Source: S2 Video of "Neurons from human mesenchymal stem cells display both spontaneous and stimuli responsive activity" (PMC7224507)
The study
The authors take human mesenchymal stem cells, from a bone marrow cell line or from the bone marrow of healthy donors, and culture them in a serum-free neuronal induction medium (growth factors, dbcAMP, IBMX and B27 supplement). They then examine the cells' shape, markers and activity.

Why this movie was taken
It is part of the calcium imaging of donor-derived cells after neuronal induction. Live cells were loaded with the calcium dye Fluo-4 (green, brighter when calcium rises) and filmed with a spinning disk microscope, with no stimulating chemical added. Calcium imaging was done between day 5 and day 18 of induction; the exact day for this movie is not given. There is one panel. The caption says the movie focuses on a single cell, but the first and last frames show a field of several cells, and which cell is meant is not marked in them. The printed clock runs from 0 to 1 min 30 s. Scale bar 20 µm.

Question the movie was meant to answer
Does the calcium signal in these unstimulated cells change over time or not, and if it changes, where and when?

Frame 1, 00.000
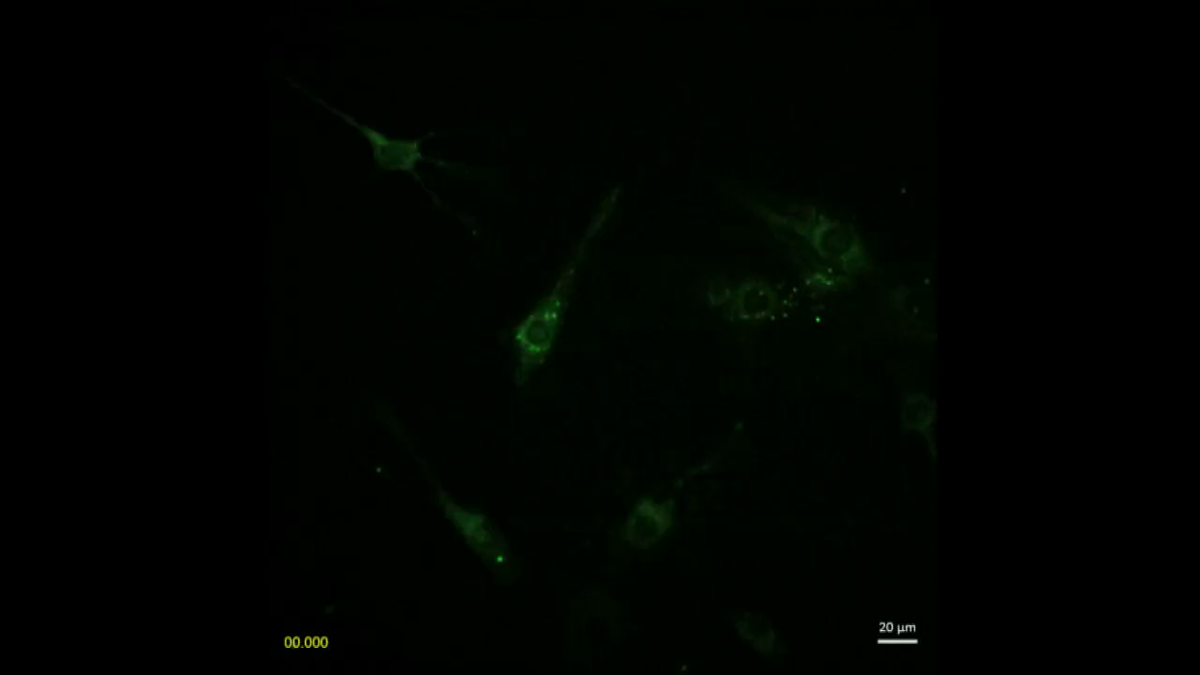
These are mesenchymal stem cells from donor bone marrow, pushed toward a neuron-like form by a medium in which dbcAMP and IBMX keep cAMP signalling high. Several cells have a compact body with thin processes: one near the edge of the field sends out a long process and several finer ones, while others are spindle-shaped with one main extension. That shape alone does not show that they are neurons, since cAMP-raising media can also make stem cells retract their cytoplasm.

Cells generally hold cytosolic calcium near 100 nM by pumping it out or into the ER. It rises when ER channels release it or plasma-membrane channels admit it. With no stimulus added, the movie asks whether these cells produce such rises on their own. Undifferentiated mesenchymal stem cells can also oscillate spontaneously (PMC4999807), so timing and location will matter.

At the start no cell shines far above the rest: Fluo-4 signal is weak in the cell bodies and even fainter in the processes. One image cannot tell a resting cell from one whose calcium is rising or falling. Several nuclei are darker than the cytoplasm around them, and bright puncta cluster near some nuclei, probably dye trapped in organelles rather than local calcium release. Fluo-4 brightness also depends on dye loading, so differences between cells do not yet rank their calcium; only change over time will.

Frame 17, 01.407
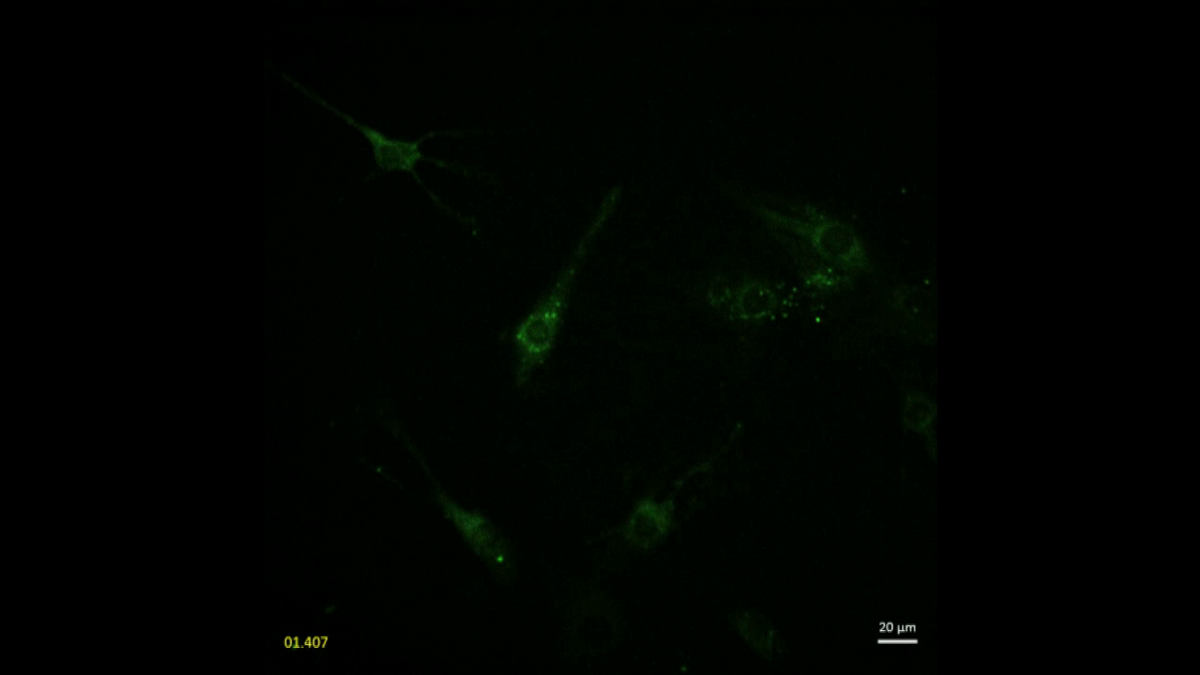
The cells show no calcium change over these first 1.4 s: no cell body brightens against its neighbours, and no rise travels along a process. Whether each is truly at rest cannot be told yet, because a slow fall would hardly show in so short a time. Fine processes on several cells look slightly crisper, but this happens across the field together, including in immobile specks, so it is better explained by the video image sharpening than by calcium entering the processes.

The puncta around the nuclei keep their positions and roughly their brightness through successive images about half a second apart. Local calcium release from ER channels typically fades within a second, so this persistence supports the earlier reading of dye held in organelles, perhaps lysosomes or other vesicles.

The quiet says little yet about cell identity. A burst of action potentials would probably leave a Fluo-4 rise long enough to catch at this sampling, but spontaneous oscillations in undifferentiated mesenchymal stem cells come tens of seconds to minutes apart (26 to 514 s in one study, PMC4999807), far longer than this interval.

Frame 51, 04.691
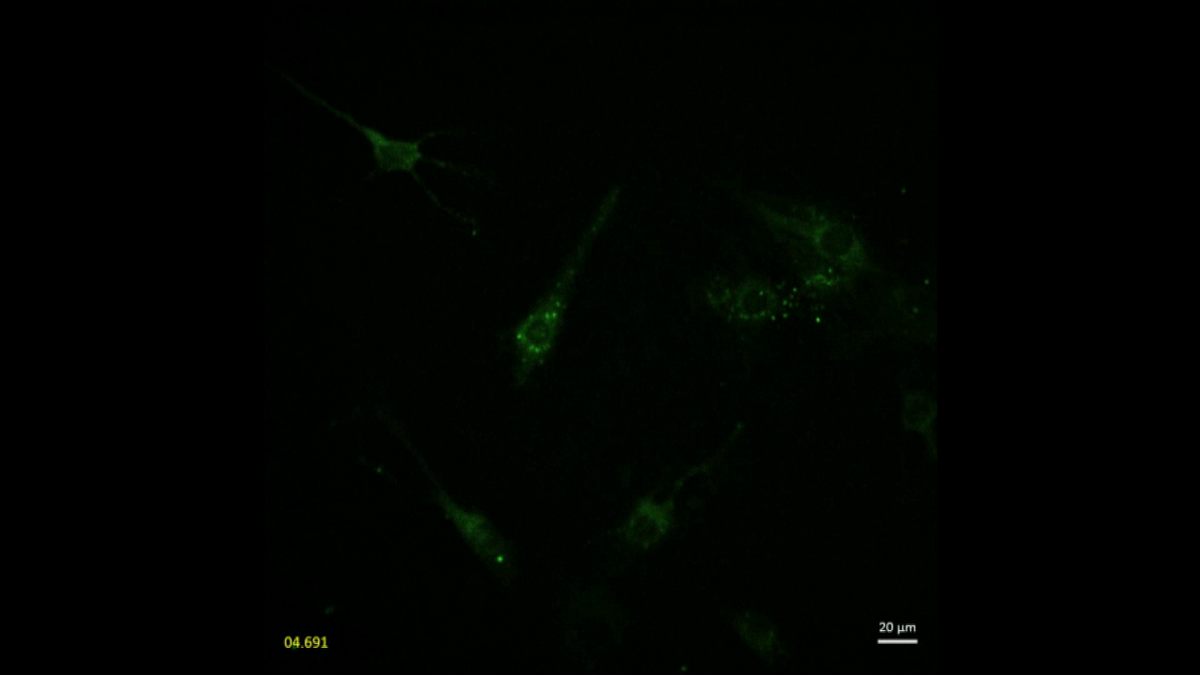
One cell has just begun a spontaneous calcium rise: the small, isolated cell low in the field, on the far side of the compact cell. Its nucleus is a dark gap until about 4.2 s; by 4.7 s Fluo-4 starts to fill it and the body is about a quarter brighter. No neighbour brightens with it, so focus or illumination is unlikely. ER release or calcium entry could both begin this way.

The punctate spindle-shaped cell may be doing the opposite. Its nucleus, only a little darker than the cytoplasm at first, dims by about a tenth after 3.5 s, while its puncta keep their places and brightness. That would fit cytosolic calcium falling and draining from the nucleus, with the puncta being stored dye that does not report it, but the change is still small.

The multipolar cell stays level: its body and processes flicker between images without a sustained rise. Sustained firing at several spikes per second would probably have raised its Fluo-4 signal by now. Isolated spikes could be too small to see here, and slow oscillations remain untested.

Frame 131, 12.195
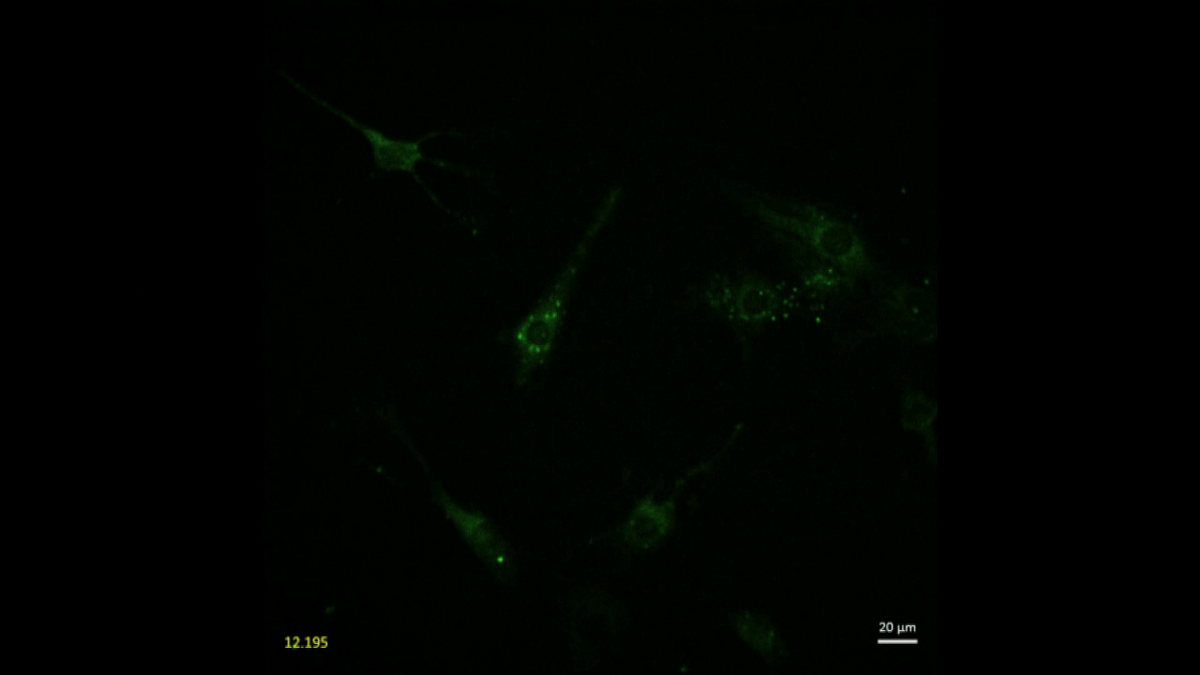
The small isolated cell completes a spontaneous calcium rise and holds it. Fluo-4 fills its body and nucleus between about 4.7 and 5.6 s, reaching some 60% above its starting level, and stays there through 12 s. A rise over about a second followed by a plateau of many seconds outlasts a single-spike response, so it needs continuing supply, probably ER release with calcium entry; repeated firing is possible too.

The punctate spindle-shaped cell is clearing calcium. Its nucleus loses about a quarter of its signal and becomes a distinct dark disc, while the bright puncta around it do not dim. Bleaching would not spare the puncta, so the cell was probably in the falling phase of a rise that began before filming. The contrast also supports reading the puncta as stored dye, perhaps in lysosomes, which is blind to cytosolic calcium.

The two cells move in opposite directions at the same moment, which argues against a common drive. The multipolar and compact cells stay level, with no rise along a process. With oscillation periods of tens of seconds to minutes in undifferentiated mesenchymal stem cells, they could simply be between rises.

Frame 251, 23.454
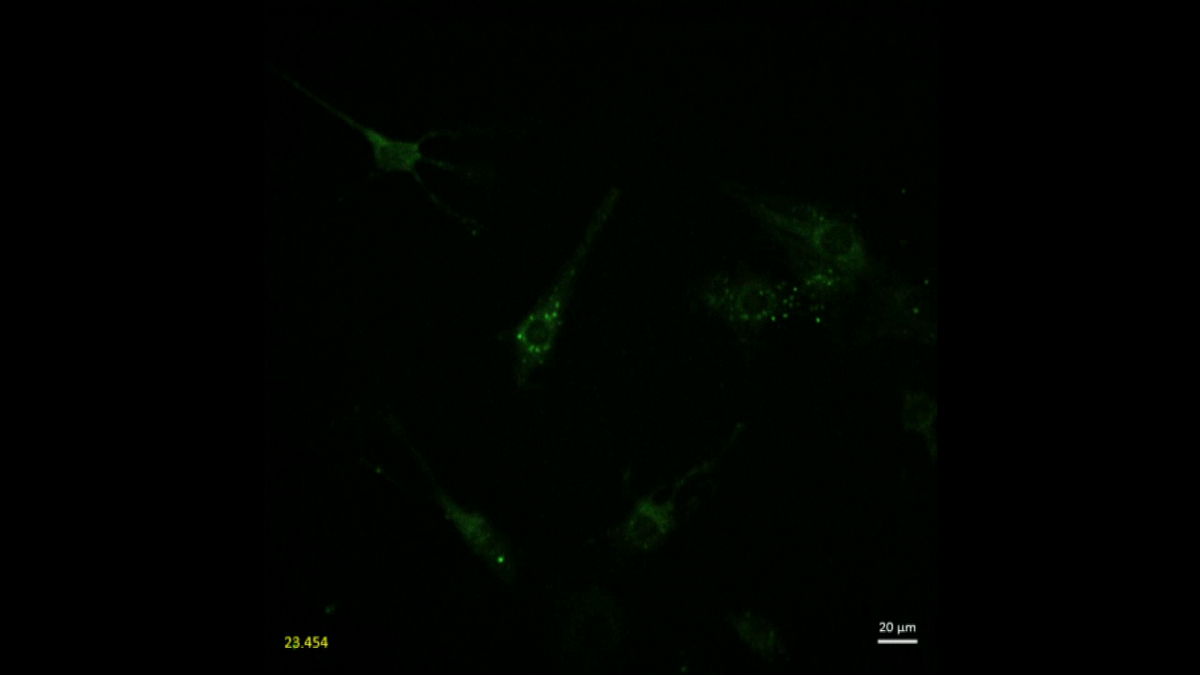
The multipolar cell shows calcium rising in some of its processes while its body stays nearly level. At about 14.5 s the outer part of the middle fine process brightens, its stretch near the body follows within about half a second, and the curved upper process joins by 16 s. Both fade again by about 20 to 21 s, while the body changes by less than about a tenth. Calcium therefore rises locally, probably by release from ER in the process or entry through its membrane, and if anything it leads at the far end. Such process-confined transients are not unique to neurons: cultured oligodendrocytes make them through store release and store-operated entry (PMC7438061).

The small isolated cell holds its plateau until about 16 s, then clears its calcium; its dark nucleus is reappearing by 23 s. Its event lasts about 20 s, like a slow store-driven transient. The punctate spindle-shaped cell finishes its fall, with its nucleus steady and dark from about 20 s.

Isolated specks outside the cells fade slightly too, so a slow loss shared across the field is probably bleaching. It is far smaller than these changes.

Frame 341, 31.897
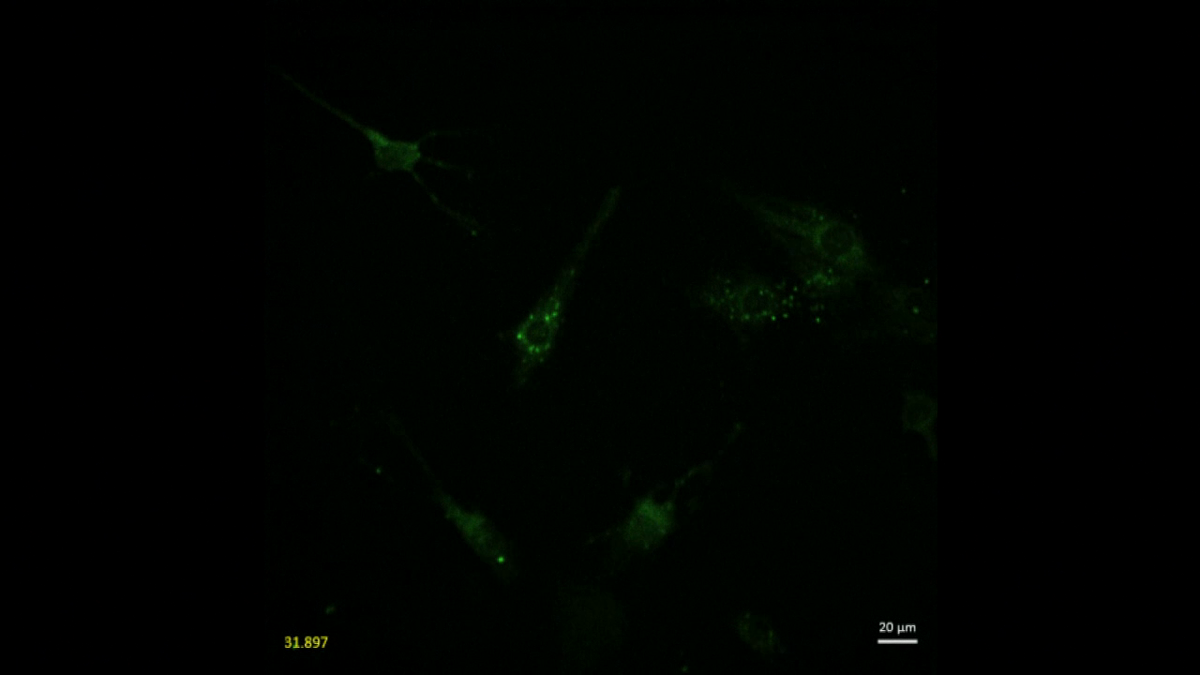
One cell now begins a strong spontaneous calcium rise: the compact cell with a single beaded process, low in the field. Its nucleus, dark against the cytoplasm until about 30 s, fills over the next two seconds, and by 31.9 s Fluo-4 is brighter across the whole cell body. Calcium passes readily through nuclear pores, so a cytosolic rise would also light the nucleus. Focus drift is less likely, because the spindle-shaped cell's nucleus stays dark and the multipolar cell's body stays level.

The process does not brighten clearly with the body, so nothing suggests a signal arriving along it. A climb over about two seconds is slower than a typical single-spike response and fits ER release, probably through IP3 receptors, though slow entry or repeated firing could look similar.

The very faint, flat cell beside it rises first, filling its dark nucleus between about 25.8 and 27.2 s and holding it, some 4 s before the compact cell starts. A signal passing between them, such as released ATP, is possible, but contact is not visible and coincidence would look the same. The small isolated cell returns to rest by about 27 s. In the multipolar cell, the far end of the lower process begins to brighten from about 31 s, while the stretch near the body does not.

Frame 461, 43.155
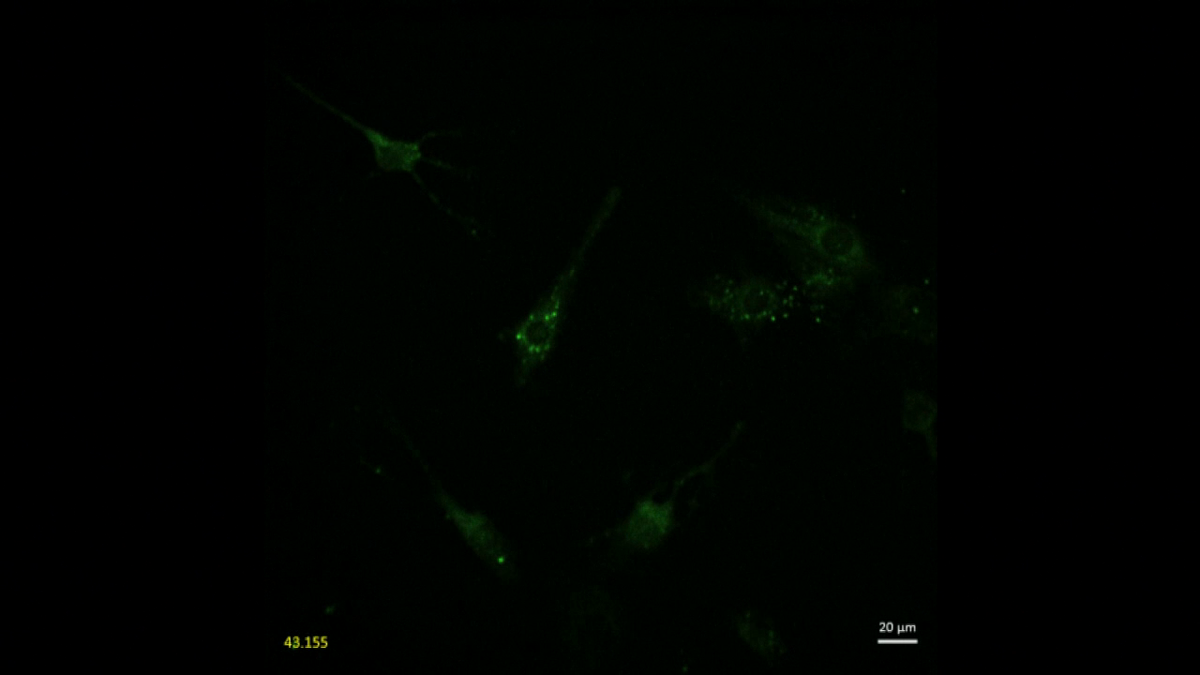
The compact cell holds its calcium rise for more than 10 s: it peaks near 32.4 s, and by 43 s it has lost only about a third of the rise, with its nucleus still filled. Its process brightens after the body, near the body first, then its middle about a second later, then its tip at about 34 s. That order fits calcium release spreading outward from the body at roughly 20 µm/s, though thin processes give weak signal. Such a plateau outlasts a single-spike response; it probably reflects ER release sustained by calcium entry, with pumps only slowly gaining ground. Repeated firing remains possible.

The multipolar cell does the reverse. Its lower process, which brightened first at the far end, fills as far as the body at about 32.4 s, dims in part, brightens again near the body at about 39 s, and fades by 43 s, while the body stays level. This is a second process-confined event, in a different branch from the one at 15 s, so each branch seems able to raise calcium on its own.

The very faint flat cell beside the compact cell stays filled until about 39 s, then dims until a darker nucleus reappears by 43 s, while its neighbour remains bright. Bleaching alone would not restore that contrast. The punctate spindle-shaped cell stays level.

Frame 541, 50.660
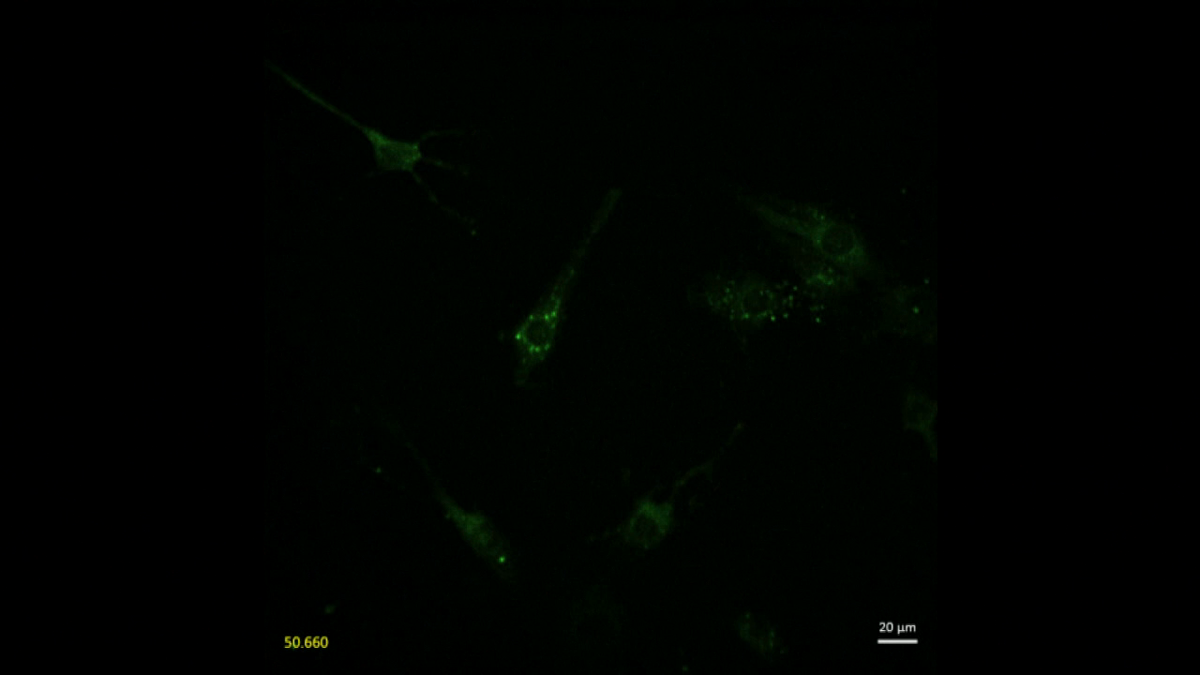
A calcium wave enters the multipolar cell's long process from its far end. The outermost stretch brightens at about 49.2 s, and within a second Fluo-4 roughly doubles along the outer two thirds, making the process a continuous line, while the stretch next to the body and the body itself stay level. The process keeps its place and the other branches do not change with it, so focus is an unlikely cause. Calcium is travelling toward the body, either from a start near the tip or from a part outside the field. A rise that takes about a second to move tens of micrometres is far slower than an action potential; ER channels triggering one another along the process would fit.

The compact cell is clearing its calcium and returning toward rest. Its body dims from about 44 s, a dark nucleus re-emerges near 47 s, and by 50.7 s the cytoplasm again stands out as a ring around it; its process fades too. Bleaching would not pick out this cell. ER and plasma-membrane pumps probably now outpace a waning release or entry.

Its whole transient lasted roughly 17 to 20 s. That suits a slow store-driven event better than a single spike, so it does not establish neuronal firing. The faint flat cell is back at rest.

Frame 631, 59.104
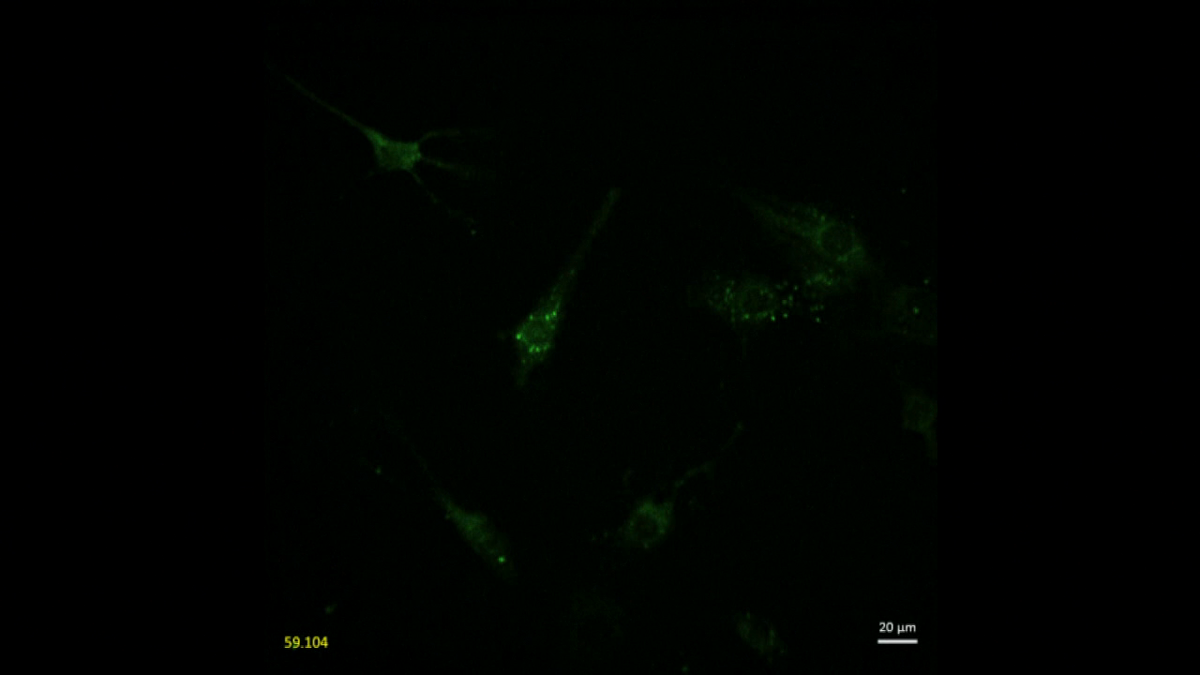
The wave in the multipolar cell's long process reaches the base at about 51.1 s, having covered some 45 µm in about 2 s, roughly 20 µm/s. It stops there: the body barely changes, and the process fades between about 53 and 57.7 s. The larger volume and pumps of the body may dilute and clear what arrives. The middle and upper processes then brighten again from about 55.8 to 56.8 s and stay bright at 59 s, and the body gains a small step of about 15% near 58 s. So this cell's processes are active well before its body, which could fit weak inputs adding up, but also ER release spreading from branch to branch.

The spindle-shaped cell with perinuclear puncta begins a clear spontaneous rise. Its nucleus stays dark until about 57 s, then jumps between two successive images at 57.7 s and is nearly as bright as the cytoplasm by 59 s, close to twice its resting level. The puncta keep their places, so the added Fluo-4 signal is diffuse, as expected if cytosolic calcium rises and enters through nuclear pores. This is a second event if its early fall ended an earlier one, nearly a minute before.

The compact cell's nucleus stays dark, which argues against a focus shift across the field.

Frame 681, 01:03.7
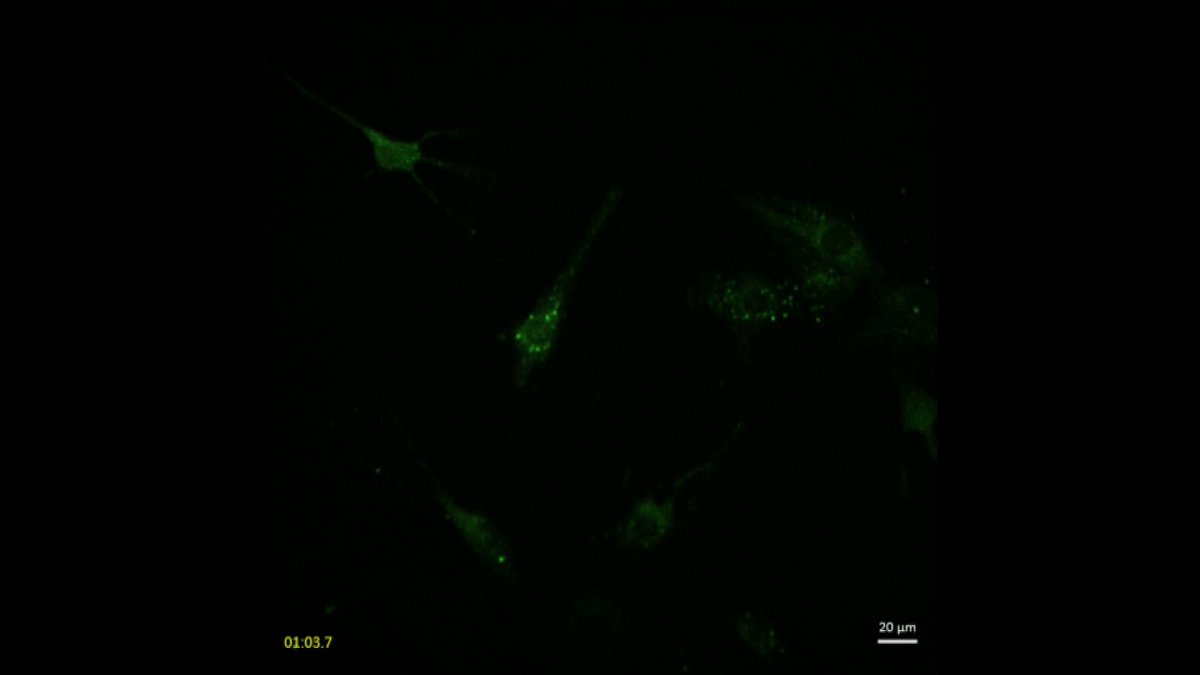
Calcium rises in several cells within a few seconds of one another. The small cell at the edge of the field, below the punctate cluster, starts at about 60.5 s: Fluo-4 fills its dark nucleus and body within about a second and extends into its short tapering end. The multipolar cell's body follows at about 61.4 s, climbing to roughly half above its resting level by 62.4 s and then pausing, while its nucleus fills. The middle and upper processes were already bright, so in this event activity in those branches came before the body's, although this does not show that it caused it.

The spindle-shaped cell goes on rising to about twice its resting level near 63.5 s, so its event is a full one. The compact cell keeps a dark nucleus, so a field-wide focus or brightness change is unlikely.

The flat cell just above the edge cell begins to brighten at about 63.3 s. The two lie about 60 µm apart and the delay is about 3 s, so a diffusing signal such as ATP could link them; no wave is visible in the gap between them, and separate store-driven events remain possible. The rapid onsets suit ER release, with entry possible.

